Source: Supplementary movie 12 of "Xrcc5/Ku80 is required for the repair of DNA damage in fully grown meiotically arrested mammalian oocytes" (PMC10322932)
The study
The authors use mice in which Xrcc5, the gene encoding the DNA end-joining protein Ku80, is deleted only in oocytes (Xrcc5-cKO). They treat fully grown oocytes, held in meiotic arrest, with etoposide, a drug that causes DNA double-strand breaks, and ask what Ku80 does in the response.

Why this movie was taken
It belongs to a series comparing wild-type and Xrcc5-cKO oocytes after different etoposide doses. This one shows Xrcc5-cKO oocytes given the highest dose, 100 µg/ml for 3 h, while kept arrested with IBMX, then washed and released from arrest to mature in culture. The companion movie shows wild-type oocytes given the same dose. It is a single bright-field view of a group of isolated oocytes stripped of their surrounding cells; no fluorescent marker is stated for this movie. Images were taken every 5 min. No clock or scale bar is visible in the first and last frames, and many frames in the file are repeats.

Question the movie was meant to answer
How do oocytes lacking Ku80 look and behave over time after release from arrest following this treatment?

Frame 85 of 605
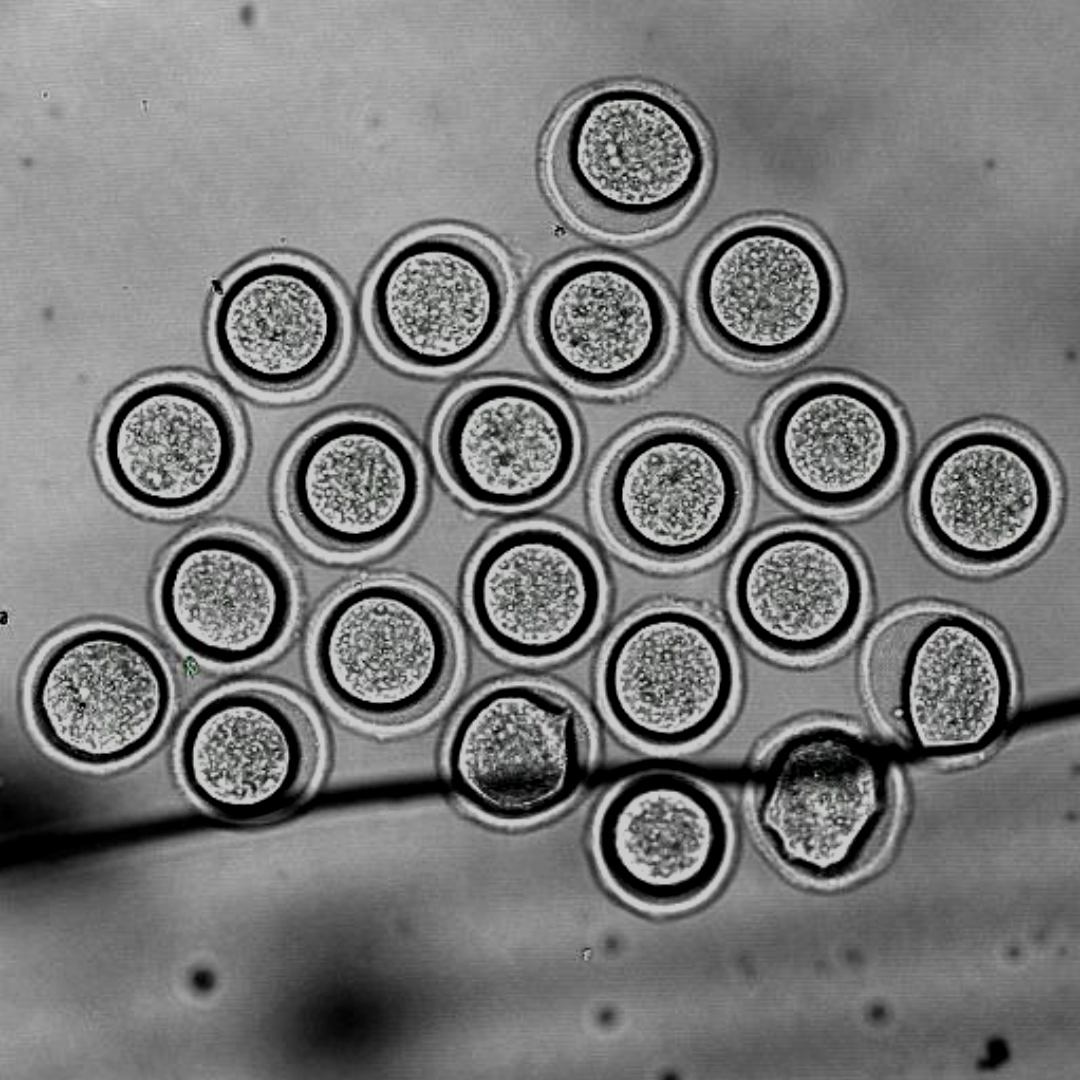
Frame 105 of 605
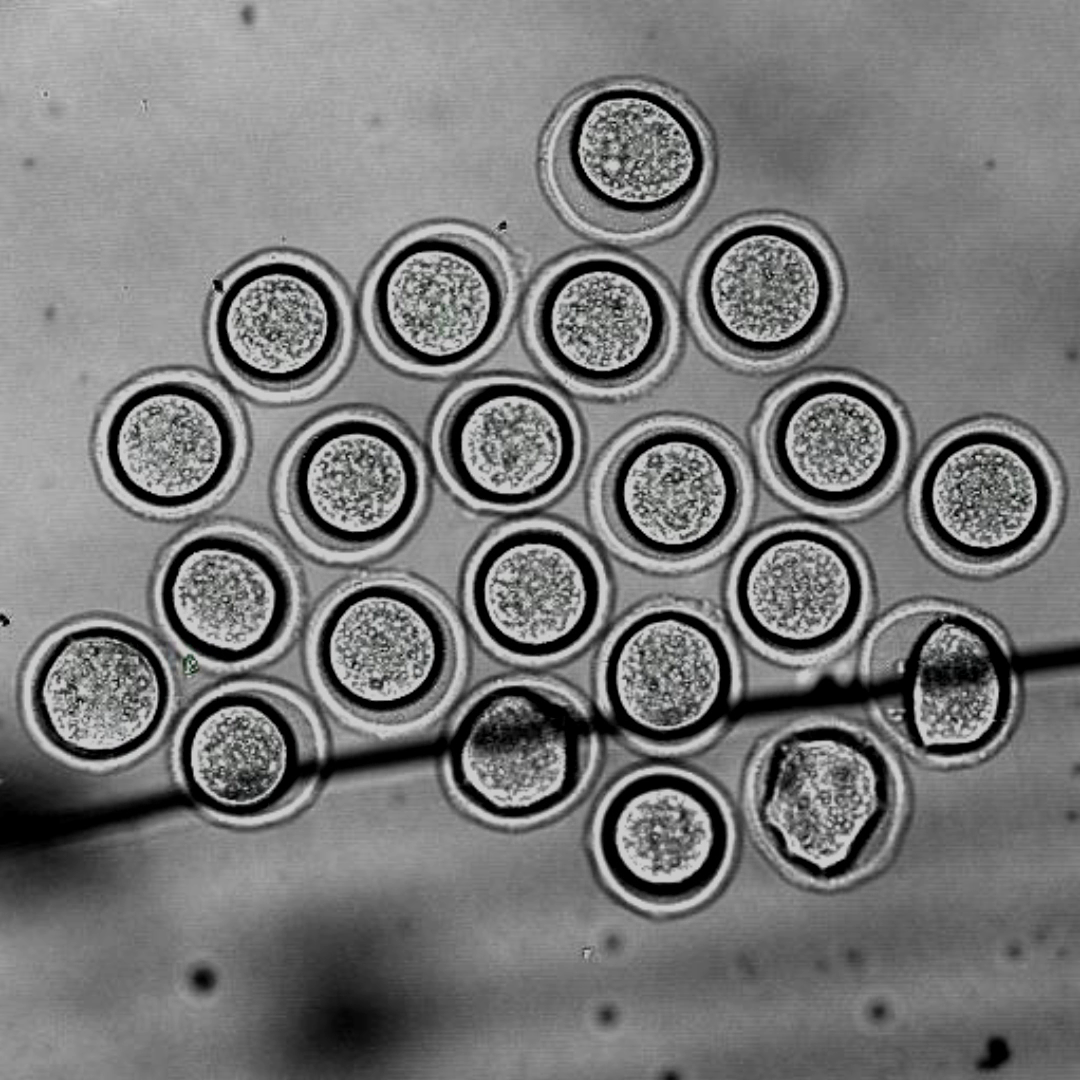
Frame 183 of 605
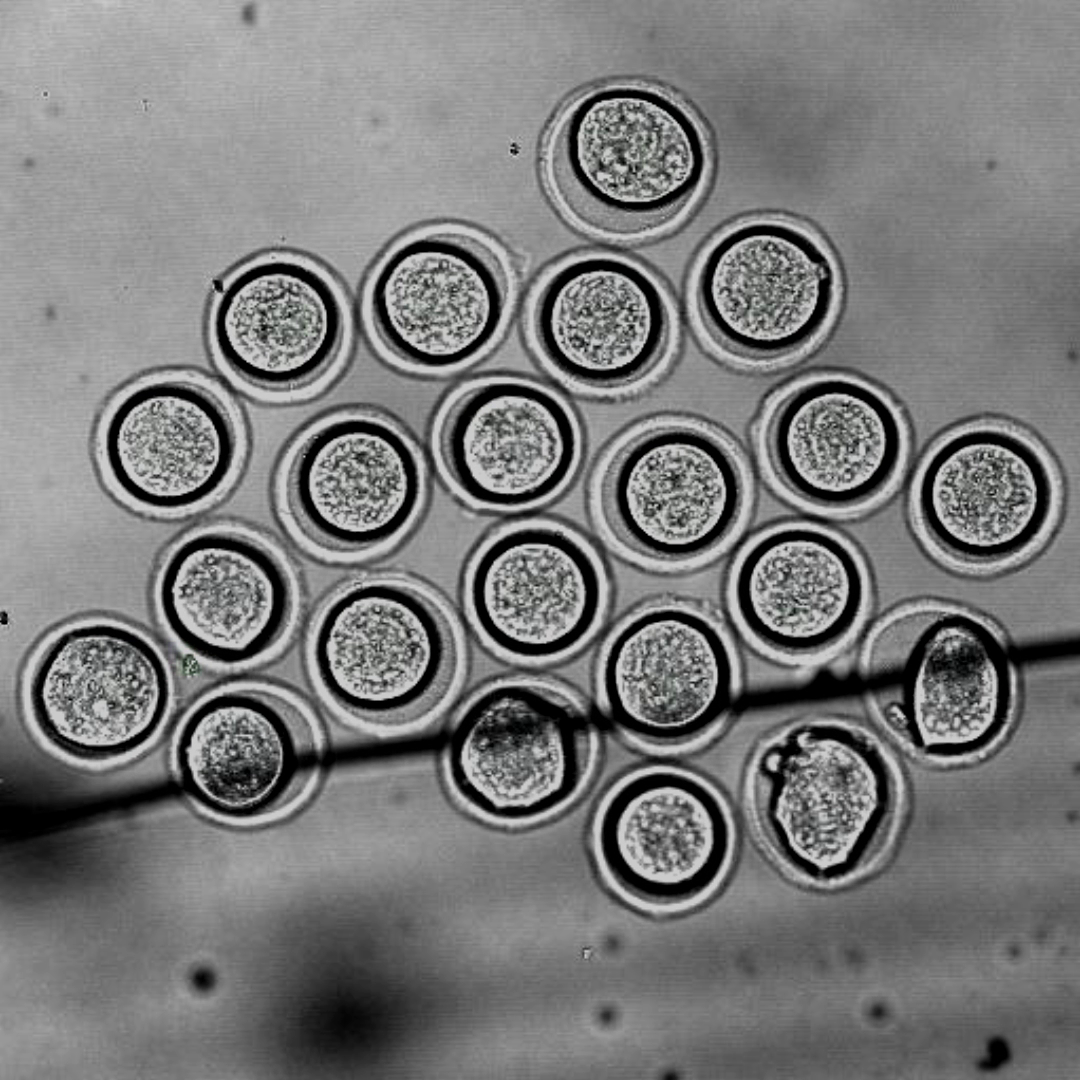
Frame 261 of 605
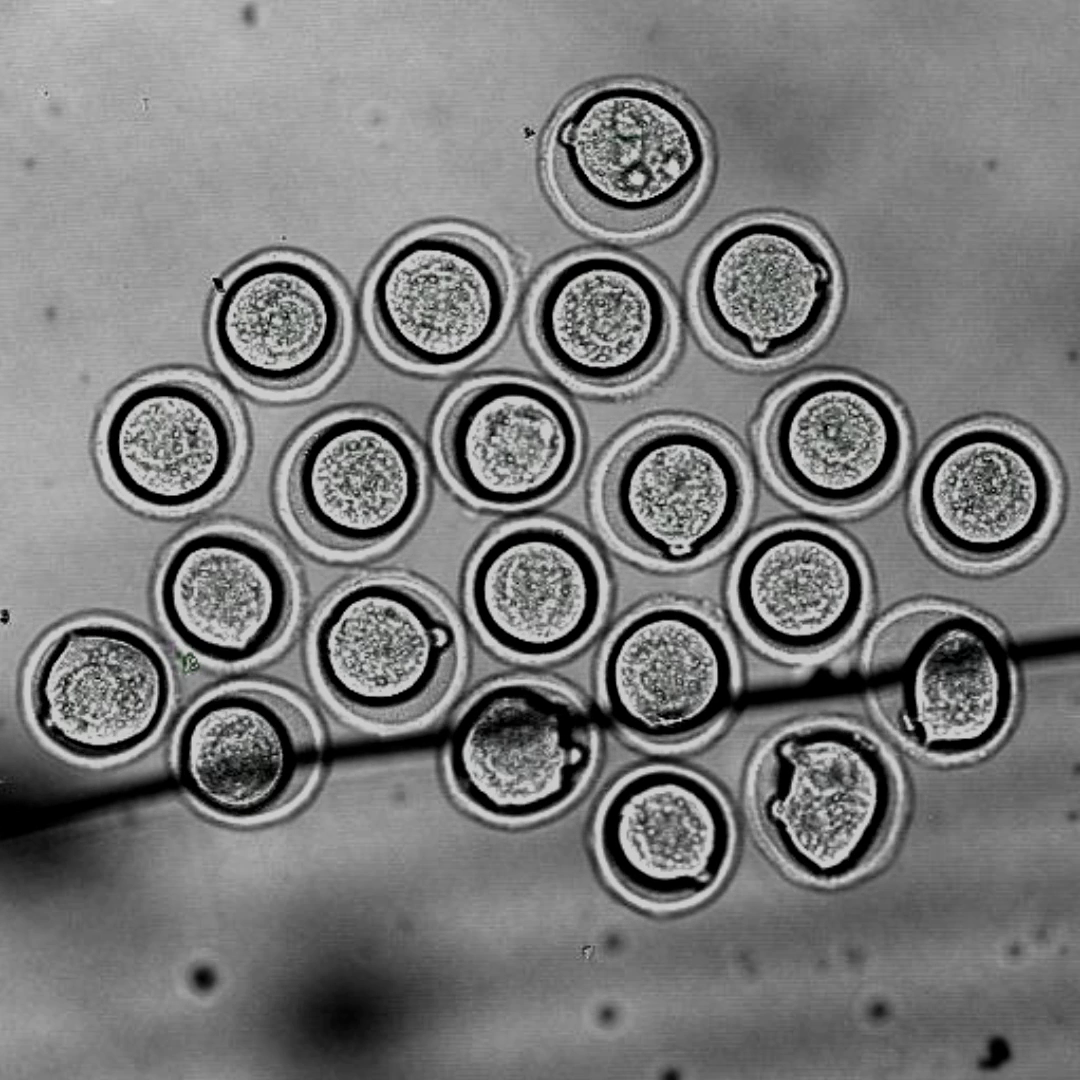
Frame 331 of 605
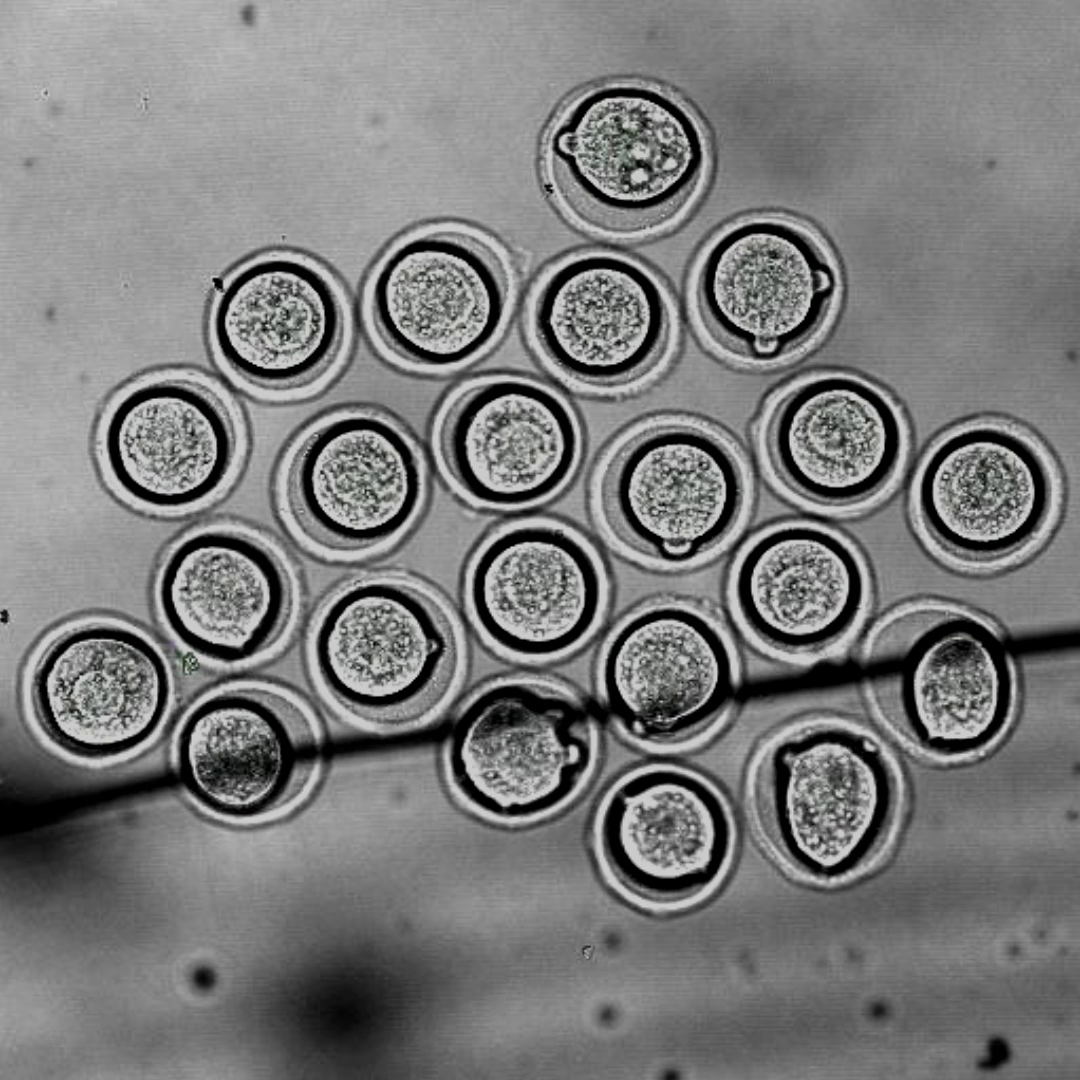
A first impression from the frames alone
A crumpled oocyte heals to a near-sphere over most of the movie, then abruptly caves in within one image step. Seen: the cell is faceted by frames 52-156, indented with vesicles by 173-261, teardrop-shaped by 328-380 and nearly round by 518-587. In the last distinct image it is elongated and notched on about the previously indented upper-left flank, with a dark out-of-focus mass beside the notch. Inference: recovery needs a working cortex, so the late collapse looks like an acute event at an old weak site. It could be cortical rupture, a misplaced furrow, or pressure from the object behind the dark mass.

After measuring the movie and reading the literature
Crumpled egg rounds up, then suddenly pinches
One of 22 drug-treated mouse eggs crumpled and then rounded up, much as some untreated eggs do, and in the last distinct picture flattened beside a new blurred bulge, which may be a late attempt to divide or a late bulge of dying cell.

The cause of the final event cannot be tested here: it is one image of one cell in 22, without chromosome or membrane label. The reader's description is accurate; a wounded cell failing at its weak point is only one of the readings left.

An oocyte near the lower edge starts slightly oval with its nucleolus visible. From about frame 33 it becomes faceted, carries small blebs at its upper-left flank at about frames 149-395, and is nearly round by about frames 415-457. Circularity is 0.988 at first, mostly 0.87-0.95 while misshapen, and 0.993-0.995 at frames 479-581. In the last of 59 distinct images its aspect ratio jumps from 1.08 to 1.44. The sd of such steps over 22 oocytes is 0.019 and no other cell changes; in the wild-type companion movie (16 oocytes) the largest is 0.024. The zona and brightness are steady, so the change is real. Frames 591-605 repeat that image.

Crumpling does not need Ku80 loss or etoposide. At least 3 of 12 untreated wild-type oocytes are as dented by eye, and faceted cells occur in untreated Ku80-null oocytes and in 1 of 16 wild-type oocytes at 100 µg/ml. Rounding elsewhere is often partial, with aspect ratios still about 1.14-1.21 late or just before extrusion, so this cell rounds more fully. Over-soft oocytes are known to deform; applying that here is inference. Bleb disappearance is in the paper.

The last image could be polar-body extrusion. In untreated Ku80-null oocyte 4 one flank flattens beside a new body within one image, with aspect ratio up by 0.19, and retraction at anaphase I is published. Here the flattened flank faces a new dark, blurred mass inside the zona, about a fifth of the cell's width, and the cytoplasm looks intact. But the same measurement also speaks against this: five other oocytes in that movie became rounder at their largest step near extrusion, none reached +0.36, and their polar bodies are resolved and usually bright. The flank had also blebbed before. I therefore put division at about 50% and a large late bleb or death contraction at 33%.

If it is a division, it is an exception to the paper's statement that all treated oocytes arrested without a polar body; that transition is not plotted at 100 µg/ml. Bleb timing suggests images about 15 min apart, placing it near 14.5 h (inference). Raw later images, or the 16 h chromosome and spindle staining of this cell, would settle it.

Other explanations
Large late bleb, fragmentation or death contraction at the old indented flank, without chromosome segregation: 33%. For: this flank blebbed earlier, the treatment causes fragmentation, the site is similar, and its rim was already thickening. Against: circularity had been at or above 0.98 for about 17 images, earlier blebs were small and slow, and none of the other 21 oocytes does this.
Cortical rupture or lysis: 7%. Against: texture, rim and median grey are unchanged and projected area fell only 1.4%; but one projection cannot exclude volume loss.
Outside object pressing or drifting in: 6%. For: the mass is blurred and appears in one step; debris drifts elsewhere. Against: it lies inside the zona outline, which does not move, and local darkening preceded it.
Whole-cell rotation showing another profile: 4%. For: a perivitelline vesicle shifts about 20 px in the same step. Against: it would not create the mass.
For early crumpling, the dark drop edge crossing this cell at frames 17-79 coincides with onset and may have exaggerated it; crumpling also occurs in movies with no such edge over the cell.

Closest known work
Nearest: PMC10322932 (source, opened): same movie and condition; reports blebs appearing and breaking down. Left as new: only the single last-image flattening with a dark mass in 1 of 22 oocytes.
PMC6168559 (opened): protrusion at anaphase I with retraction of the oocyte's antero-posterior diameter. Similar geometry to the last step; differs in being normal oocytes with labelled spindles and chromosomes.
PMC7125192 (opened): cortical tension falls in meiosis I; artificially extra-soft mouse oocytes deform strongly, and softness is the commonest defect in a natural population. Differs: tension was manipulated, and deformations were stable over the 1.5 h examined.
PMC5665484 (opened): DNA damage blocks meiosis I through the spindle checkpoint. Differs: no Ku80 loss, no shape phenotype.
PMC13490734 (abstract only): denuded oocytes completed maturation after mild low-dose etoposide. Differs: low dose, no Ku80 deletion stated.
PMC9377708 (abstract only): transmitted-light shape phenotyping of maturing oocytes; no DNA damage stated.

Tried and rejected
Stage drift, focus or exposure change: rejected (zona fixed, grey constant, neighbours unchanged). Contour error at the last step: rejected by overlays. Repeated frames: real; they reduce the final event to one image. Lysis: no visible loss of refractility. Second late collapser here (22 oocytes) or in WT 100 µg/ml (16): none. AR rise as a general marker of extrusion: came out against me, since only oocyte 4 of the untreated cKO movie shows it at extrusion and oocytes 0, 1, 6, 8 and 9 fell; absence of a step also does not exclude extrusion (oocyte 7). Volume loss from projected area: not decidable with one axis unseen. Untreated WT and cKO 50 µg/ml were judged by eye only. A check was an empty test. The search on natural shape change returned nothing relevant.

